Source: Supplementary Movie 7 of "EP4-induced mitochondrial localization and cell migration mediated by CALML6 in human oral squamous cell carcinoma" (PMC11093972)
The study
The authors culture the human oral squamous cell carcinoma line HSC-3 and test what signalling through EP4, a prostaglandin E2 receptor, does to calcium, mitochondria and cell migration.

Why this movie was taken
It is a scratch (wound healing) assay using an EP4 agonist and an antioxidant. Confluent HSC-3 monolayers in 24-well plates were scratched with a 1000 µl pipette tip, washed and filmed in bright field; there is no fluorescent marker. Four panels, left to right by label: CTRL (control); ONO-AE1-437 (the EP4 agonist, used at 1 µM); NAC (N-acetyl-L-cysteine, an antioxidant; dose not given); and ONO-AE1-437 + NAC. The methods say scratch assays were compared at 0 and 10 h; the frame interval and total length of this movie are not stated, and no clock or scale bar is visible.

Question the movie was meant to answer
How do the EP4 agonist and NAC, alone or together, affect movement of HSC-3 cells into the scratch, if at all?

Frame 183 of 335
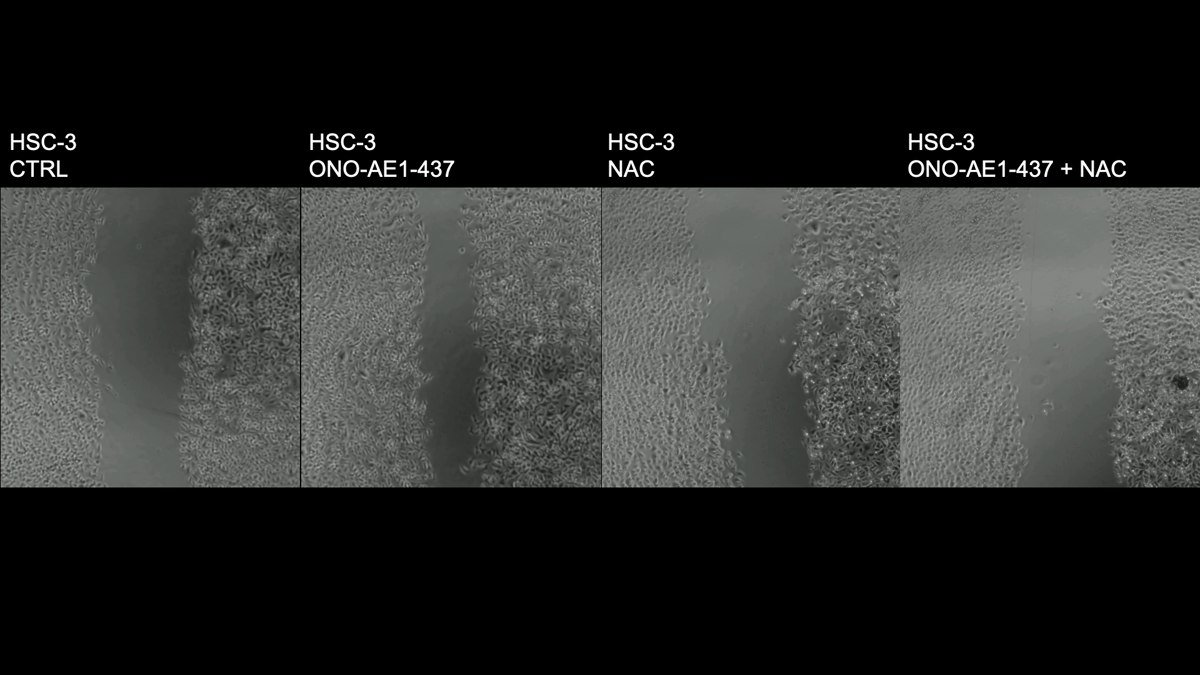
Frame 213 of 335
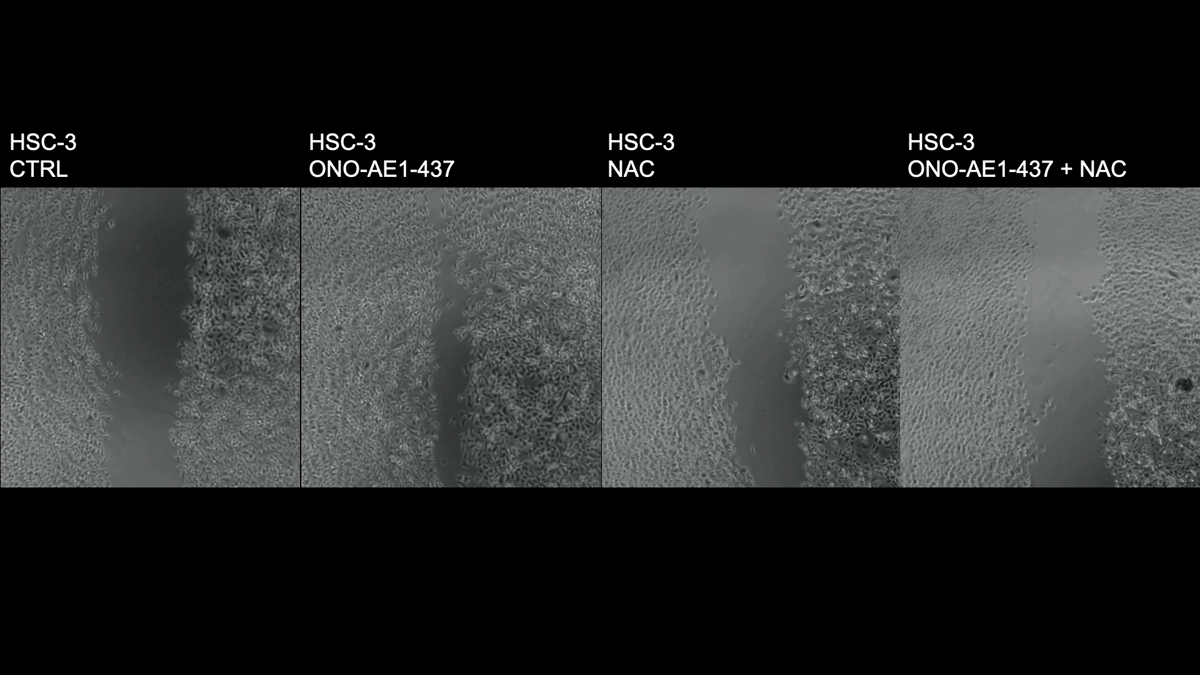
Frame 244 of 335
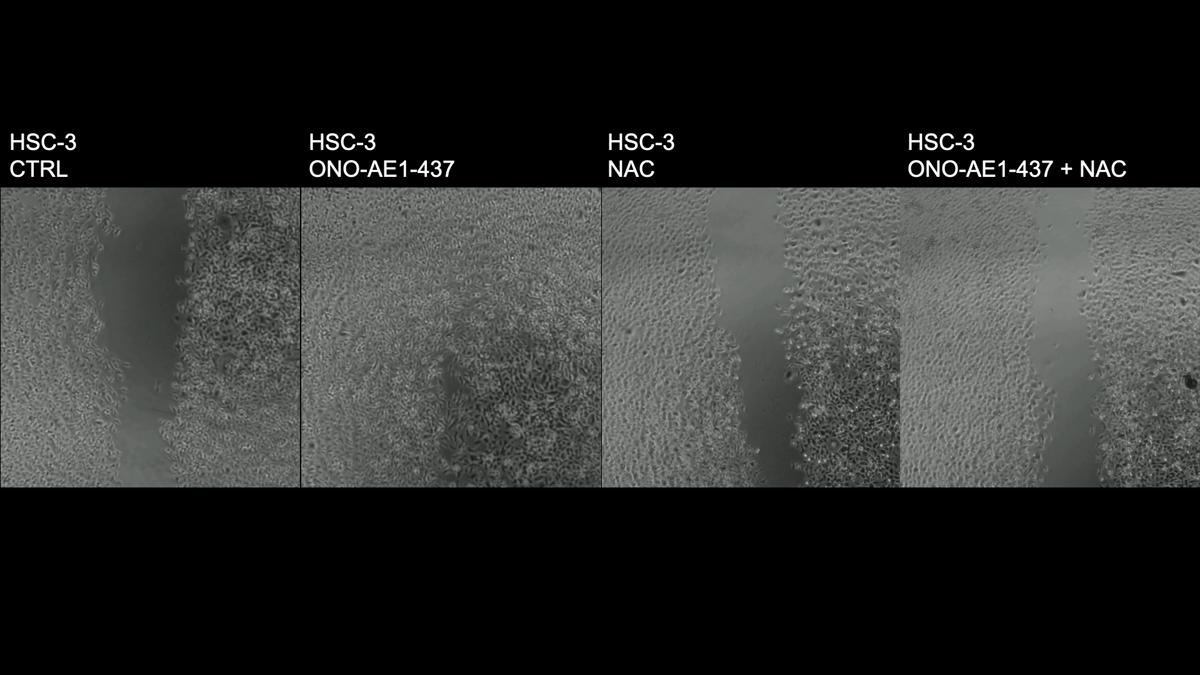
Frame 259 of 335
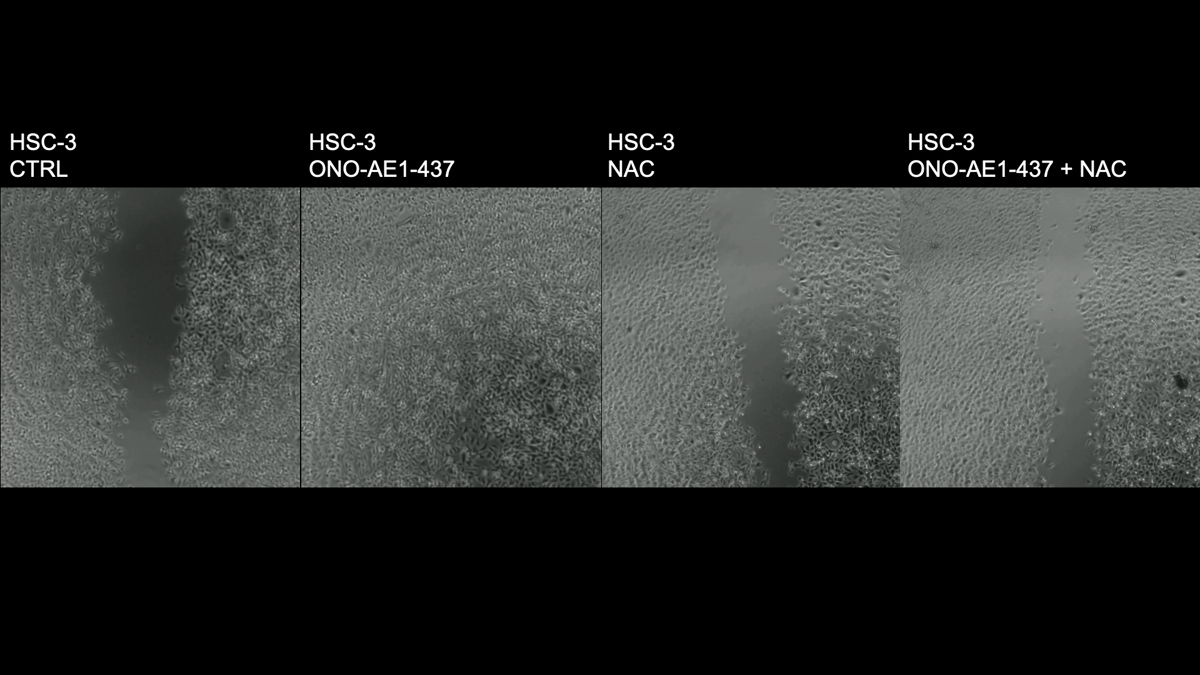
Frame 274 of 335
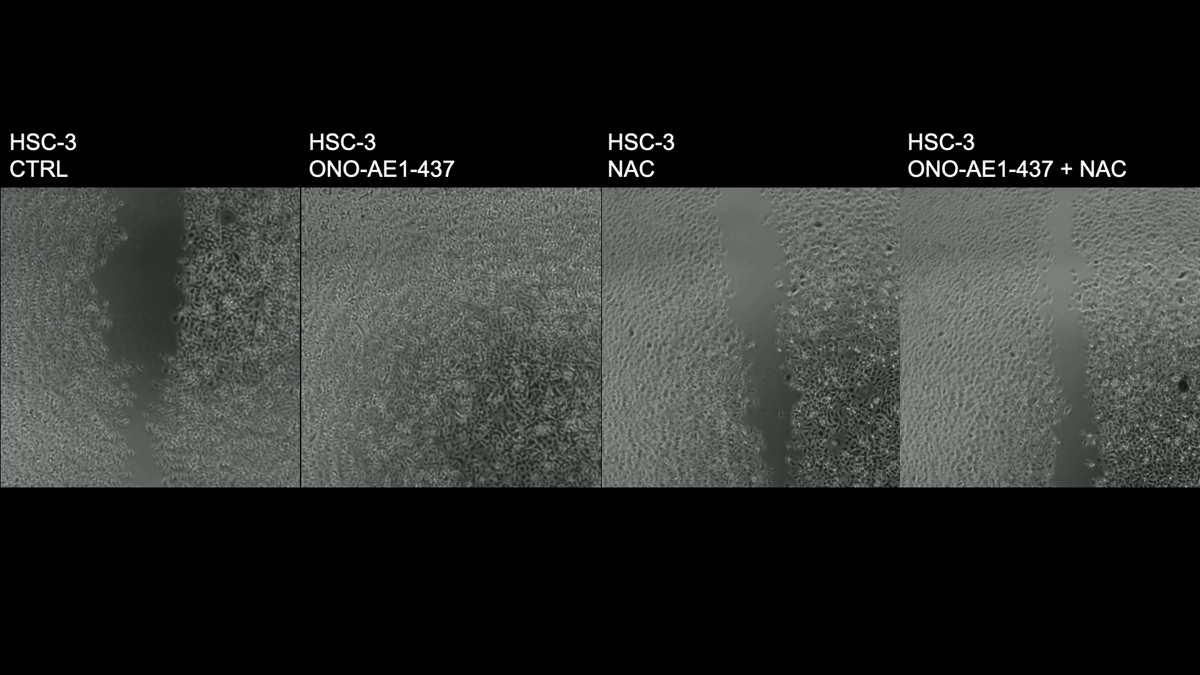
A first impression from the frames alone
With NAC, the EP4 culture appears time-shifted: it tracks control, then closes at about the pace the agonist alone showed earlier. Seen: the combined gap follows control and NAC alone until about frame 183, then narrows at nearly every recorded step and is almost gone by frame 319. By rough reading of the sheets, its late rate is close to that of the agonist alone after frame 153, reached some 50-60 movie frames later. Inference: NAC may delay entry into a fast-migrating state rather than lower the final speed. Possible causes are NAC depletion, slow build-up of an oxidant signal past a threshold, or a later oxidant-independent EP4 branch. A comparison at a single time point would call the same data either full or no inhibition. Control and NAC alone also speed up, but less, and there is one field per condition.

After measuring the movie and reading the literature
Antioxidant weakens EP4-driven wound closure, one field
In the one field filmed per condition, cancer cells given an EP4 activator plus an antioxidant closed the scratch about as slowly as untreated cells for roughly ten hours, then sped up but remained slower than with the activator alone, so the data do not support a mere delay at unchanged speed.

What cannot be tested comes first: there is one EP4 agonist + NAC field (1 of 1), no redox measurement, and no NAC in the four other movies opened. Everything below describes that field.

The source paper argues that EP4 makes oral cancer cells migrate partly through reactive oxygen, because NAC removed the agonist's effect in a scratch assay scored at 10 h. The first reader proposed that NAC delays the response, which then runs at full speed.

The movie holds 22 images. The 10 h panel of Supplementary Fig. 15A matches step 10, so a step is about one hour (inference). The second half of the movie is not scored in the paper.

I measured gap width by texture at three thresholds and checked the outlines. All four cultures begin at 4-4.7 px per step. The agonist culture breaks upward near step 8, to about 12; the combined culture near step 11.5, from 4 to 9.5. NAC alone and control also nearly double, to just under 7. The lag and rise are therefore real in this field, and the gain in speed exceeds NAC's.

Equal final pace is not supported. Late speed is 75% of the agonist's (within-field interval 63-90%). Sliding the agonist curve later fits worse than slowing it 1.3-fold, and with both free no positive delay remains. The fit recovered a planted delay.

Several measurements weaken this. Peak speeds overlap, and on absolute widths slowing wins only modestly. Slowing also beats shifting for control and NAC. Early speeds are equal, so uniform slowing is not the whole account. At step 14 the combined gap equals NAC alone (54 px); it pulls ahead only afterwards. The late doubling of the agonist culture is absent in 3 of 3 other uninhibited agonist panels. Field variation is a serious rival.

The useful remainder is about the end point. At step 10 the combined culture had moved 118% of control against 162% for agonist alone; by step 14, 135%. NAC alone went 127% to 130%. The authors told reviewers that agonist wounds were closed beyond 10 h and that they wished to limit proliferation. Here the agonist gap was 48% open at step 10 and closed near step 15.

NAC loss, an oxidant threshold, late proliferation and a slower EP4 branch such as IL-6 are all untested. Replicate wells followed to closure, with NAC re-dosed at 8 h, would separate NAC loss from the others.

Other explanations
1. Field-to-field variation, no NAC-specific kinetics (about 28%). For: one field per arm; late doubling under agonist in 0 of 3 other uninhibited panels; CTRL halves differ up to about 2-fold; starting gaps differ 117-129 px. Against: both halves of the combined field agree; gain exceeds NAC and CTRL within this movie.
2. Delayed entry at unchanged speed, the reader's view (about 12%). For: later break; overlapping peak speeds. Against: late-speed ratio 0.75 (0.63-0.90); poor shift-only fit; free shift -0.9 h.
3. General late acceleration only (about 10%). For: CTRL and NAC nearly double; gap equals NAC alone at step 14. Against: at 44-50 px remaining, speeds are ONO 12, ONO+NAC 9, NAC 6.4, CTRL 6.6-7.2, so width alone does not set speed.
4. Display or segmentation artefact: not supported.

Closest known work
Nearest: PMC11093972 (source, opened in passages): same cells, drugs and fields; NAC blocks the EP4 boost at 10 h. Left as new: only the unreplicated course from 10 to 21 h.
PMC12859506 (opened, passages): same group, ONO-AE1-437 in HSC-3, scratch at 0 and 10 h; EP4-induced IL-6 secretion increased over 1-6 h (peak 6 h, then declining) and IL-6 blockade reduces migration. No NAC scratch result or front-speed series in the passages read.
PMC8064576 (opened, passages): two-phase scratch closure, fast then slow, endothelium; opposite order, no NAC seen.
PMC4109844 (opened, passages): HGF/Met-induced acceleration waves in migrating sheets; no antioxidant seen.
PMC8554533 (opened, passages): GCN2 loss delays keratinocyte closure, with ROS involved; no NAC test seen.
PMC4057691 (not opened, abstract): NAC speeds scratch closure of CCD-966SK cells.
PMC7591531 (not opened, abstract): unjamming and metabolism at an advancing front.

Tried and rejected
Pure time shift: disfavoured, not excluded. Width as sole driver of speed: rejected. Threshold dependence: none. Splicing or unequal update times: none. Left and right fronts separately: not used, stage drift not corrected, so 'both fronts' is not established. NAC in other movies: none among four opened. One script failed and was rerun. Not run: bootstrap of shift/stretch fits.

